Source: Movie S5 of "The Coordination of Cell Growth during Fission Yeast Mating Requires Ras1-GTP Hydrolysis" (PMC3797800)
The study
The authors work with Schizosaccharomyces pombe, a rod-shaped yeast, and ask what switching off the small GTPase Ras1 (by GTP hydrolysis, with its GAP, Gap1) does for cell growth and signalling in response to mating pheromone. They compare wild type with cells lacking gap1 or carrying Ras1 mutations.

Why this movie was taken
It is the wild-type reference for matching movies of the mutants. Here "wild type" means normal ras1 and gap1; the parent reporter strain lacks cyr1, so cells can respond to pheromone without starvation, and carries lacZ at the sxa2 locus. Cells express CRIB-GFP (CRIB domain fused to 3xGFP), a marker for active, GTP-bound Cdc42. They sit on minimal-medium agarose containing 10 µM pheromone. Single greyscale fluorescence panel, one image every 10 min; at each time the brightest z-slice was chosen. 77 frames; no clock or scale bar visible in the first and last frames.

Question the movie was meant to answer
Where is active Cdc42 in wild-type cells during pheromone exposure, and how do its distribution and the cells' shape behave over time?

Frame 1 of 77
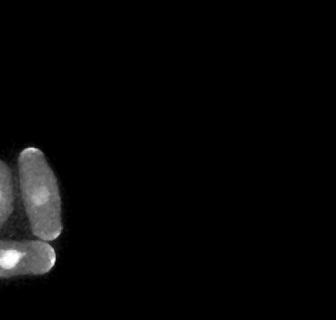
These fission yeast cells still show the polarity of vegetative rods, with active Cdc42 concentrated at their ends. In the one fully visible cell, CRIB-GFP marks a cap at each tip, broader at the free end and skewed to one corner at the end touching its neighbour, while the flanks carry no comparable enrichment. This pattern suits bipolar growth, although one frame cannot show growth. The neighbouring cell also has a cap at its visible tip. The round signal mid-cell is the reporter's known nuclear pool, not Cdc42 activity at the membrane; why it is so much brighter and pointed in the lower cell is unclear.

From other work, Cdc42-GTP directs actin cables, exocytosis and wall synthesis to the tips. Ras1-GTP promotes Cdc42 activation through the exchange factor Scd1, and also supports the pheromone MAPK cascade through Byr2. Gap1 switches Ras1 off. Without cyr1, cAMP signalling is low, so the cells can respond to pheromone without starving; responders typically arrest in G1 and extend a mating projection.

The experiment asks whether normal Ras1 cycling lets pheromone redirect these caps into a confined growth site. No projection is visible yet, so this frame serves as the starting point.

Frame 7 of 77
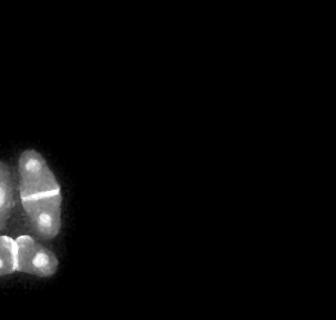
Both cells leave tip growth to divide. Within about 10 min active Cdc42 largely leaves the tips and CRIB-GFP appears at the cell middle; daughter nuclei then sit near opposite ends as equatorial spots mark the division site. CRIB-GFP next spans the cell, becoming a bright plate by about 40 min, consistent with Cdc42-GTP supporting membrane delivery and septum synthesis; two apposed membranes add to the brightness.

The lower cell, slightly ahead, begins separating in the last 10 min. Its daughters part on the side facing the upper cell, where the new ends bulge and carry CRIB-GFP, but remain joined deeper in. Turgor probably rounds them as glucanases digest the septum. The upper cell stays septated.

The pointed nucleus noted earlier was probably in early mitosis, so these cells were near division, not simply growing. From other work, pheromone arrests cells in G1, so cells already past that point finish dividing first. No mating projection is visible yet.

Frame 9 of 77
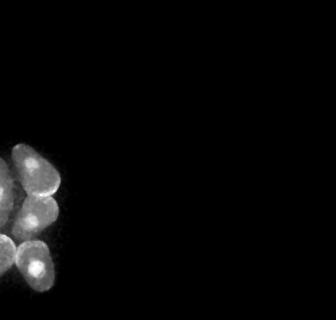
Both divisions have moved into cell separation, and the flat septal faces have become rounded new ends. Within 10 min the upper cell's septum splits and its daughters swing apart like a hinge, opening on the side away from the left-hand neighbour. So fast a shape change fits turgor bulging the new walls once glucanases cut the junction, rather than growth. The lower pair, further along, now touches only over a small area.

Active Cdc42 is leaving the division site. In the lower pair, CRIB-GFP thins from a bright plate to a weaker arc over each new end. In the upper pair it is unequal: one daughter keeps a strong crescent on its new end while its sister has only a faint rim, although a single z-slice may exaggerate this. The daughter with the crescent also shows a faint signal at its old tip, perhaps the start of repolarization. The crescent is probably left from septation, not yet a pheromone-induced site; no projection has formed.

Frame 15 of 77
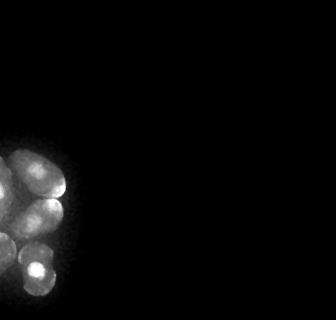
The two upper sisters have now re-established polarity, each with one dominant active Cdc42 zone. In the uppermost cell, the new-end crescent thins while CRIB-GFP flares as a strong cap on the old tip; within 10 min the balance reverses, the old-tip cap is gone, and the new end holds a strong zone that stays, brightening and dimming. A weak crescent remains at the new end throughout, so its septation remnant and the later zone cannot be cleanly separated, although the sudden rebrightening shows new recruitment. Her sister fills a strong zone on her own new end within the first 10 min and keeps it. Vegetative cells usually resume growth at the old end, so new-end zones in both suggest pheromone is redirecting polarity. Competition for Scd1-based positive feedback could explain one zone winning. Both ends are fuller, but neither has a clear projection.

The lower daughter remains unsettled: weak cortical patches change place, and its outline becomes pinched mid-cell. With one nucleus and no CRIB-GFP plate, this does not look like septation; dispersed growth around a non-growing waist is possible, though the abrupt final change could partly reflect focal plane.

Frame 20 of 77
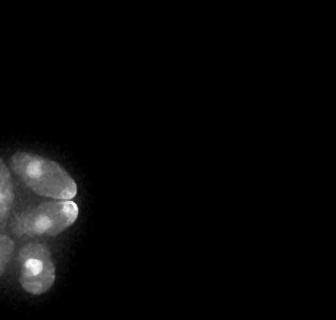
The two upper sisters have turned their persistent Cdc42 zones into directed growth. Over 50 min both new ends advance and taper while active Cdc42 stays at them, and the old ends remain weakly marked and show no clear extension. This polarized growth from one end is the first convincing sign of early mating projections, although new-end growth alone could look similar at this stage.

Each zone stays put but its strength varies. The uppermost cell keeps a strong crescent for about 30 min and then weakens, while its sister's cap fades and recovers by the end. Positive feedback with delayed inhibition could produce this, but 10 min sampling and the choice of z-slice cannot establish a rhythm. A round signal just inside the sister's tip is unexplained; it may be an internal compartment or a cap seen obliquely.

The lower daughter barely elongates, as faint patches appear at its end and flank without settling. Its waist softens and varies between frames, so the earlier pinching was probably partly a focal effect.

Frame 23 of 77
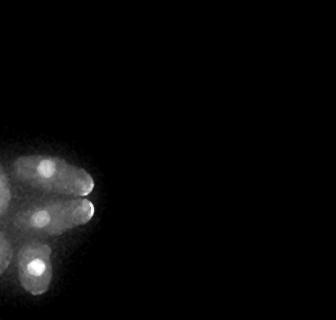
The two sisters' new-end growth now looks like mating projections. In 30 min both cells lengthen at the tip while the rear ends gain little, and each tip narrows ahead of a shoulder on the outer side of the cell. This strengthens the earlier tentative reading. The sisters also swing from facing each other toward lying parallel, the angle between them closing by about 10° in a single 10 min step, so part of the apparent tip advance is this pivot; they are probably pushing against each other or against crowded neighbours as they elongate.

Active Cdc42 is confined to these tips but keeps changing there. The sister's strong cap almost vanishes within 10 min, then returns as a sharp crescent; in the uppermost cell, CRIB-GFP moves from the apex toward the flank facing its sister. Growth persists through these dips, so secretion and wall remodelling probably outlast a brief loss of Cdc42-GTP, although slice choice may deepen the dips. With uniform pheromone outside, such local wandering may be a search for a partner. The sister's nucleus moves toward the tip and back, possibly driven by microtubules.

The lower daughter still has no stable zone. A small knob forms at its corner nearest the sisters, initially with weak CRIB-GFP, perhaps a first attempt at local growth.

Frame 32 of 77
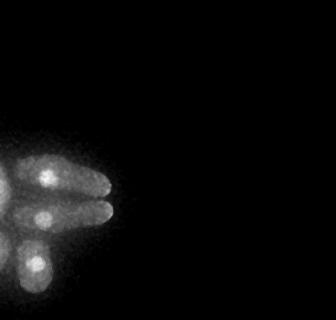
The two sisters are now steadily extending their mating projections. Over about 90 min each tip advances at a nearly constant pace while the rear ends stay put, leaving a narrower neck ahead of the original body. CRIB-GFP stays at these tips but rises and falls in each cell, and both caps are weak at the end; falling contrast against the cytoplasm may contribute. Steady growth through this flicker supports the idea that secretion and wall remodelling average over brief changes in Cdc42-GTP.

The sisters grow side by side without fusing. They are probably both M cells: from other work, M cells respond to P-factor and Sxa2 degrades it, so disrupting sxa2 should prolong the signal. Each keeps a single, shuttling nucleus and forms no septum, consistent with G1 arrest.

The lower daughter gains little length. A patch flares on its flank and is gone within 10 min, so no site stabilizes. Its earlier corner knob also vanishes, so that was probably a focal or rotation effect rather than lasting growth.

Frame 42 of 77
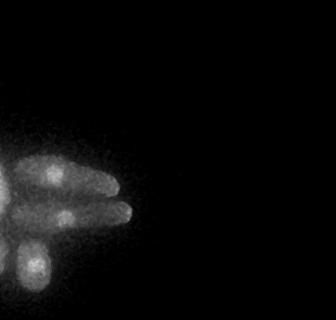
The two sisters keep extending their projections, but at different rates, and the difference partly tracks how long each holds active Cdc42 at its tip. The lower sister keeps a CRIB-GFP cap through most of these 100 min and advances steadily, gaining about twice as much length. The uppermost cell has almost no cap at first and slows for about 30 min to roughly a quarter of her previous pace; her CRIB-GFP then returns on the side facing her sister, spreads over the apex, and growth resumes, but only at about half her former rate although the crescent is clear again. Earlier I said growth persists through dips; a longer gap does seem to slow it, probably because secretion and wall remodelling run down without Cdc42-GTP, and recovery of the zone does not restore full speed at once. Both caps are weak again at the end.

The uppermost nucleus moves toward the tip, briefly drawn to a point, then returns. Something is pulling or pushing on it; microtubules are one candidate, but fission yeast nuclei are also drawn toward growing tips by a process that needs actin cables (PMC8015250), and the movie cannot tell these apart. The faster sister's nucleus shifts forward with her lengthening cell.

The lower daughter shows brief bulges on opposite flanks but stays a short oval, still without a stable zone.

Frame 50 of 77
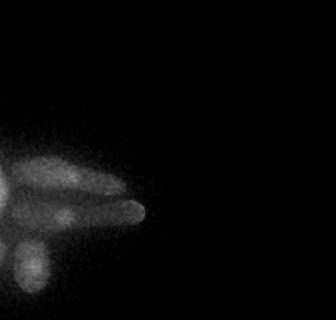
The uppermost cell suffers an abrupt change that ends her polarized growth for now. For the first 50 min both sisters hold CRIB-GFP at their tips and advance at about the same pace, her cap building to a clear crescent about 30 min in. Then, within one 10 min step, her cytoplasm turns bright and patchy around dark round spaces, probably vacuoles, her outline shrinks by roughly a tenth and her tip pulls back slightly. Ten minutes later she is nearly smooth again. She keeps her fluorescence, so she does not lyse, and her neighbours look unchanged in the same image. A brief loss of water or another stress would fit; a shift in focus of this one cell is harder to exclude. Afterwards her cap fades to nothing visible and the tip, now pointed, regains little length. From other work, the stress kinase Sty1 can disperse the Cdc42 module from tips (PMC5106388), one possible reason; nothing here reports it.

The lower sister keeps active Cdc42 at her tip throughout, its strongest part sometimes shifting within the apex, and advances steadily, so she ends with about twice the gain. Her nucleus makes one brief forward excursion, then stays behind as the projection lengthens, so its earlier forward shift was not simple coupling to growth. Neither sister forms a septum, still consistent with arrest.

The lower daughter remains a short oval with no lasting zone. Overall dimming, probably partly bleaching, makes weak caps harder to exclude.

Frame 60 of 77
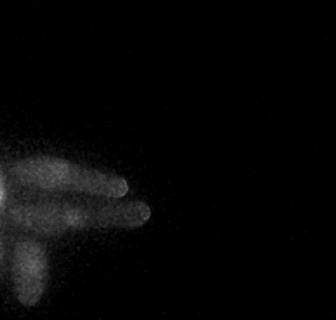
The two sisters lose their steady advance, while the lower daughter finally begins polarized growth. Over these 100 min her end away from the sisters extends steadily and narrows, lengthening her by about a fifth, while the opposite end stays put. No strong cap appears, only faint enrichment at times, so her Cdc42-GTP zone is probably weak or out of focus. This may be a late mating projection, but ordinary tip growth is not excluded.

The lower sister's tip cap drops sharply within 10 min and then only flickers, and her extension slows to about a third of its earlier pace. About 70 min in, CRIB-GFP appears at her rear end; 10 min later it is a small spot there while the tip is marked too, and after another 10 min only the tip is marked. Her rear end can therefore still recruit active Cdc42. She might be sharing limited Scd1 or other activators between her ends, but the front weakened several times before without any rear signal, and both ends are marked at once in one frame, so a simple trade-off is not shown. The episode is too brief to produce visible growth there.

The uppermost cell shows no cap for about an hour and barely elongates, then rebuilds a clear crescent on a rounded tip. She has thus survived her earlier upset and can repolarize at the same tip; her pointedness meanwhile came from that contraction or from focus. Both sisters' nuclei keep shuttling, and neither forms a septum.

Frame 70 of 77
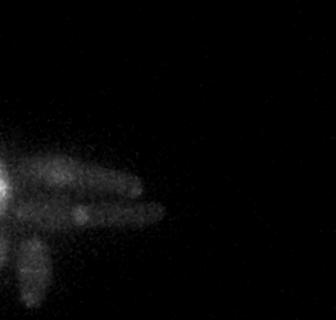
The lower daughter, until now the least polarized cell, appears to be dividing. Her long axis has kept growing, her single central nuclear signal disperses, and CRIB-GFP forms a thin transverse line across her middle by the end, barely hinted at 10 min earlier, with faint brighter areas near both ends. This fits mitosis followed by active Cdc42 at a new septum. My earlier idea of a late mating projection is then less likely: her extension was probably vegetative growth. She has spent about ten hours since her last division, most of it as a short oval with fleeting Cdc42 patches, which is much longer than a usual cycle, so she was probably held back and then resumed cycling rather than ignoring pheromone. In related cyr1, sxa2>lacZ cells, mitotic division was reported to resume after 10-12 h in pheromone (PMC3701009, a paper with an expression of concern about some images). Why she made no projection first is unclear.

Both sisters resume modest tip growth, by similar amounts, without septa; a small common displacement of the whole group accounts for part of the advance. The lower sister re-establishes a crescent on her narrowing tip and keeps it for most of the interval, before it becomes indistinct just as her nucleus sharpens, so the plane imaged may have changed. The uppermost cell's broad cap shrinks to a small patch on the outer side, then becomes faint as her tip still advances, so growth again outlasts visible Cdc42-GTP, although dimming may hide weak caps.

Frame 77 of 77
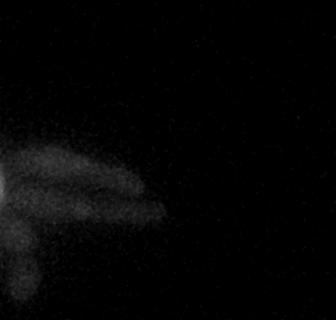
The lower daughter completes her division, which confirms the septum suggested by the faint CRIB-GFP line. The line fades within 10 to 20 min, a narrow dark gap crosses her middle by about 50 min, and 10 min later the halves are notched apart and angled, consistent with septum digestion and turgor rounding the new ends. This cell therefore went through a full cycle in pheromone, though a slow one, so her late extension was most likely vegetative growth after any arrest had ended.

The two sisters remain unseptated and gain little or no tip length. The uppermost cell becomes more arched, perhaps because the dividing cell and the crowded neighbours push on her. The lower sister's tip shows faint CRIB-GFP at about 50 min, but no cap persists in either; dimming means weak Cdc42-GTP cannot be excluded.

Over the whole movie, the responding wild-type cells mostly kept one dominant but fluctuating Cdc42-GTP zone and built a single long projection. Normal Ras1 switching may help keep that zone both confined and renewable, which the mutant movies must test.

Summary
Active Cdc42 marks where a fission yeast cell delivers membrane and remodels wall; pheromone signalling through Ras1 is known to help choose that site. At the start, CRIB-GFP caps the tips of rod-shaped cells. Both cells first finish dividing: by about 60 min Cdc42-GTP has moved to the septum, and by 80 min the daughters are separating. By 140 min the two upper sisters each hold a dominant zone at the new end. Growth from these ends becomes convincing mating projections by about 220 min, as the sisters swing toward parallel, and the projections lengthen steadily and equally to about 310 min. The uppermost cell then slows while her cap is missing and later catches up in pace, until at about 470 min she abruptly contracts, turns patchy, and loses her cap for about an hour. The lower sister, who keeps her cap, extends further. Both slow between 490 and 590 min, resume modestly, and gain little after about 690 min. Neither sister forms a septum, consistent with G1 arrest. The lower daughter never holds a lasting cap; she elongates late, shows a septum-like line near 690 min and divides by the end.

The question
The movie answers this partly. In the two responding cells, active Cdc42 is mostly confined to one tip per cell, where it brightens, fades and shifts within the apex, and each cell builds a single long projection. Frames 15–23 show the zones settling and growth beginning; frames 32–50 show extension with fluctuating caps. Exclusivity is not absolute: the uppermost cell briefly marked her old tip before frame 15, and the lower sister's rear end was briefly marked between frames 50 and 60. Only two cells respond, 10 min sampling cannot define a rhythm, and late dimming hides weak caps. Ras1's role requires the mutant movies.

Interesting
First, projections advance through short losses of visible Cdc42-GTP but slow after longer ones. The uppermost cell falls to about a quarter of her pace when her cap is absent for some 30 min, and recovers only half of it when the crescent first returns. Secretion and wall remodelling may carry a short memory of the polarity site. I am moderately sure of the pattern, less of the cause; her later stall follows the contraction near 470 min and is not clean evidence. Fast full-volume imaging of CRIB-GFP with an exocyst marker, plus acute Cdc42 inhibition, would test it.

Second, the lower daughter grows late and divides about ten hours after her previous division, while her neighbours remain unseptated. She was probably delayed by pheromone and then resumed cycling, as reported after 10–12 h in related cells (PMC3701009, which carries an expression of concern about some images). The division is fairly certain, the reason unknown; a pheromone-induced reporter and a cell-cycle marker, followed across many lineages, would test it.

Third, the uppermost cell's sudden patchiness and shrinkage near 470 min is followed by loss of her tip zone, and she later repolarizes at the same tip. A transient stress may have dispersed active Cdc42, as Sty1 activation can (PMC5106388). I have low confidence from one frame, where focus could contribute; a Sty1 reporter and full z-stacks, with brief osmotic shocks, would test it.

